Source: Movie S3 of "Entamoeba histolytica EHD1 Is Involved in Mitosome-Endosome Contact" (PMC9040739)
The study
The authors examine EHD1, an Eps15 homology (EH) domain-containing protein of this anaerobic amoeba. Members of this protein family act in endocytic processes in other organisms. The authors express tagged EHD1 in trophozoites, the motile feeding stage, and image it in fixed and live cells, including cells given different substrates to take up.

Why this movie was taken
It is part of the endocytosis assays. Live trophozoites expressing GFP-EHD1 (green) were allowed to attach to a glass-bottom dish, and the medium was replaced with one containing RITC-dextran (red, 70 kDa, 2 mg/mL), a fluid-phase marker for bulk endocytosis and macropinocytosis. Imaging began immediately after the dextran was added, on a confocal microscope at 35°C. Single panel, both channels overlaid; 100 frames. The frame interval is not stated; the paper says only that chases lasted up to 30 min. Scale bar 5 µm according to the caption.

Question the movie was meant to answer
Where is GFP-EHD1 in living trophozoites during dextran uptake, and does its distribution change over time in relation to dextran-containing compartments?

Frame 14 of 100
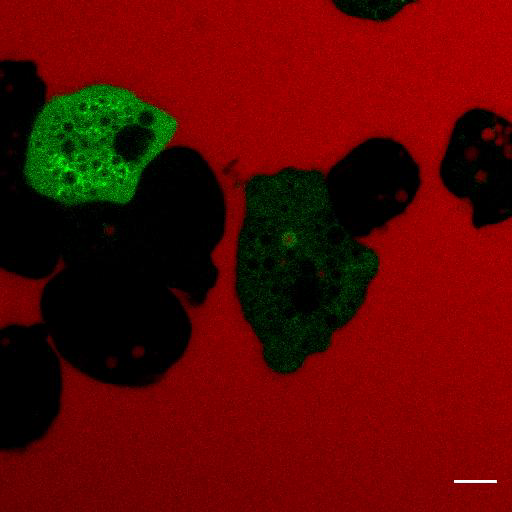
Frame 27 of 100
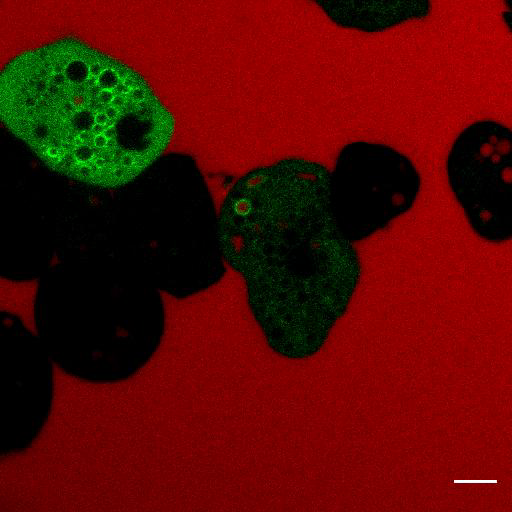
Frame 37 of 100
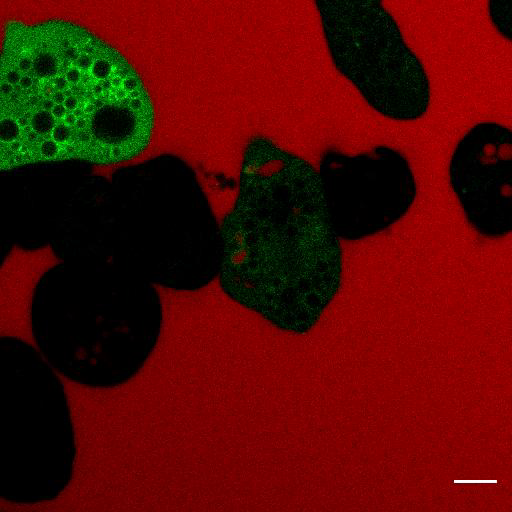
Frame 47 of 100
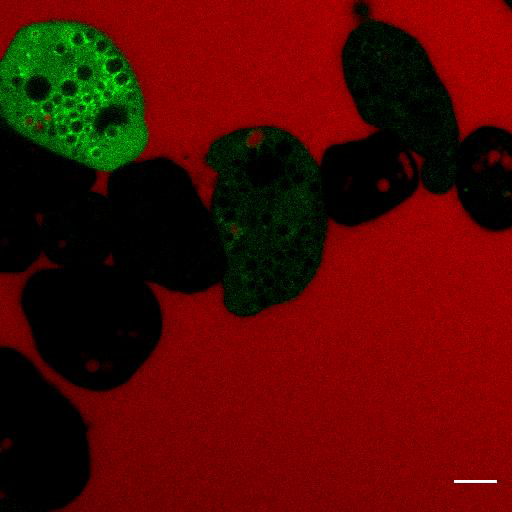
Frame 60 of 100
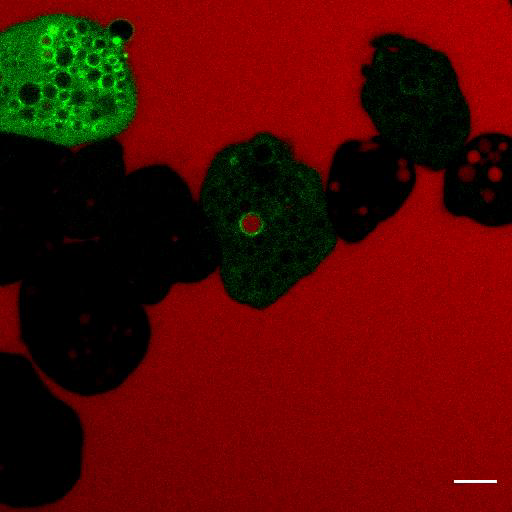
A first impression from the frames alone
One macropinosome goes from open cup to closed and bare, then to EHD1-coated. Seen: a membrane fold seals a dextran pocket at about frame 23. The pocket stays without a clear rim to about frame 31, gains edge GFP by 36-37, is rimmed at 45-46, and is probably the crisply ringed round compartment at 57-60. Known: EHD proteins in other organisms bind curved endocytic membranes and are often linked to recycling. Inference: EHD1 loads as the compartment matures, with a delay of many frames, so a role in sealing this gulp is unlikely. Identity is strong to frame 46 and only probable afterwards. This is one case.

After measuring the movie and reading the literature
EHD1 coats some gulps after they close
In two amoebae, five of seven followed gulps of fluid were bare of the protein EHD1 at first and gained a coat later, an order of events that the source paper itself reports for these movies.

An amoeba drinks by folding its surface around a drop of medium. Here the drop is red and the membrane protein EHD1 is green, so one can ask whether EHD1 is there when the gulp is made or arrives afterwards.

What cannot be tested comes first. The movies show one optical plane, without a membrane dye, mutant or stated frame interval. They cannot prove when a pocket is shut all round, reveal a small pool of EHD1 at its neck, or say what EHD1 does.

In the dim cell a fold rises at frames 21-22 and the pocket is separate in this plane by 24. Green in a thin shell around it, relative to nearby cytosol, is 0.4-0.7 through frame 30, 1.0 at 32 and 2.0 at 37. A second ring definition agrees. The dextran core stays similar while the rim rises about four-fold, so focus and red bleed are poor explanations. The first reader's order is right; loading starts at 31-32, slightly earlier than stated. The crisp ring at 58-60 is probably the same compartment, but weak frames 49-55 and a possible merge at 56 leave doubt.

In all I followed seven pockets in two cells. Five were bare first and rimmed later; two were lost while bare; none was clearly rimmed when first measured. Four had a visible cup or fold, and three of those later gained a rim. Not all the evidence is equally strong. Pocket C is uneven and overlaps the range of dark vacuoles. In the transferrin movie the rise is smaller and more gradual; one gulp shows a slight rise two frames after closure, and the other may begin as its cup finally closes. A sharp, fixed delay is therefore not established.

The best reading is that EHD1 joins the young endosome after closure. That it plays no part in sealing is a weaker inference, and any recycling role is untested.

The source paper already states the observation for this very movie: new dextran vesicles initially lack GFP-EHD1 and gain an intense signal several seconds later, with the same for transferrin. Figure 8B gives only a still. What remains is a measured curve, a small count, and a mild tension with the Discussion, which proposes scission at closure. Human EHD1 joining sorting endosomes after uptake and delayed Rab21 loading on macrophage macropinosomes make this order unsurprising. Volume imaging with a membrane marker, aligned to true closure, would decide the sealing question.

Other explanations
1. The main pocket stays open outside the plane until about frame 31 and EHD1 loads at true closure. For: single plane; the pocket reshapes at 30-36; S4-1 begins to rise about when its cup finally closes; the caption says 'newly closed'. Against: S4-2 is nearly bare for several frames after visible closure. About 30%; not excluded.
2. Focus or geometry. For: frames 38 and 49-55 look blurred or en face; C and much of S4 overlap the dark-vacuole range. Against: steady core signal while the main rim rises about 4-fold over 24-37. About 7% for the main pocket, higher for C.
3. Replacement or fusion. Before frame 48 a swap is about 3%; at 49-56 about 15%, affecting only the late ring. Loading by fusion of small coated vesicles cannot be separated from recruitment from cytosol.
4. Red bleed or soluble GFP exclusion. The same pocket reads 0.5 and later 2.0 at similar red. Under 2%.

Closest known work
Nearest, opened: PMC9040739 (the source) states the same order for the same movie. Left as new: only the measured curve, the 5-of-7 count, and the argument that visible coating after 2-D closure sits poorly with scission of that same gulp.
PMC7511005 (opened, passages): human EHD1 is recruited to sorting endosomes after internalisation and acts in fission there; EHD4 is required. Differs: human cells, receptor uptake, not one macropinosome followed.
PMC2726762 (opened, passages): Rab21 joins macrophage macropinosomes after PI(4,5)P2 and PI(3,4,5)P3 fall, about a minute after Rab5. Same kind of delayed loading, different protein and organism.
PMC13282721 (opened, passages): EHD review; mentions EHD3 and EHD4 in macropinocytosis; no such timing in the passages.
PMC8325962 (abstract only): JIP4 recruited to macropinosome tubules.
Dictyostelium EHD in phagosome maturation: only through the source Discussion.

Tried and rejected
Bleed, bleaching, duplicate frames and drift were checked and do not explain the rise. The dark-vacuole baseline is only a rough ceiling. An automatic 'bare neighbour' control in S4 failed: it read 1.18-1.56 because its shell overlapped the coated neighbour, which also warns that late S4 ratios may be inflated. A peak-profile measure returned no values. Tracking of pocket C is broken at 40 and after 45. A third S4 pocket was judged by eye only and is not counted. S5 and S2 were not measured. No seconds are given because no frame interval was found.

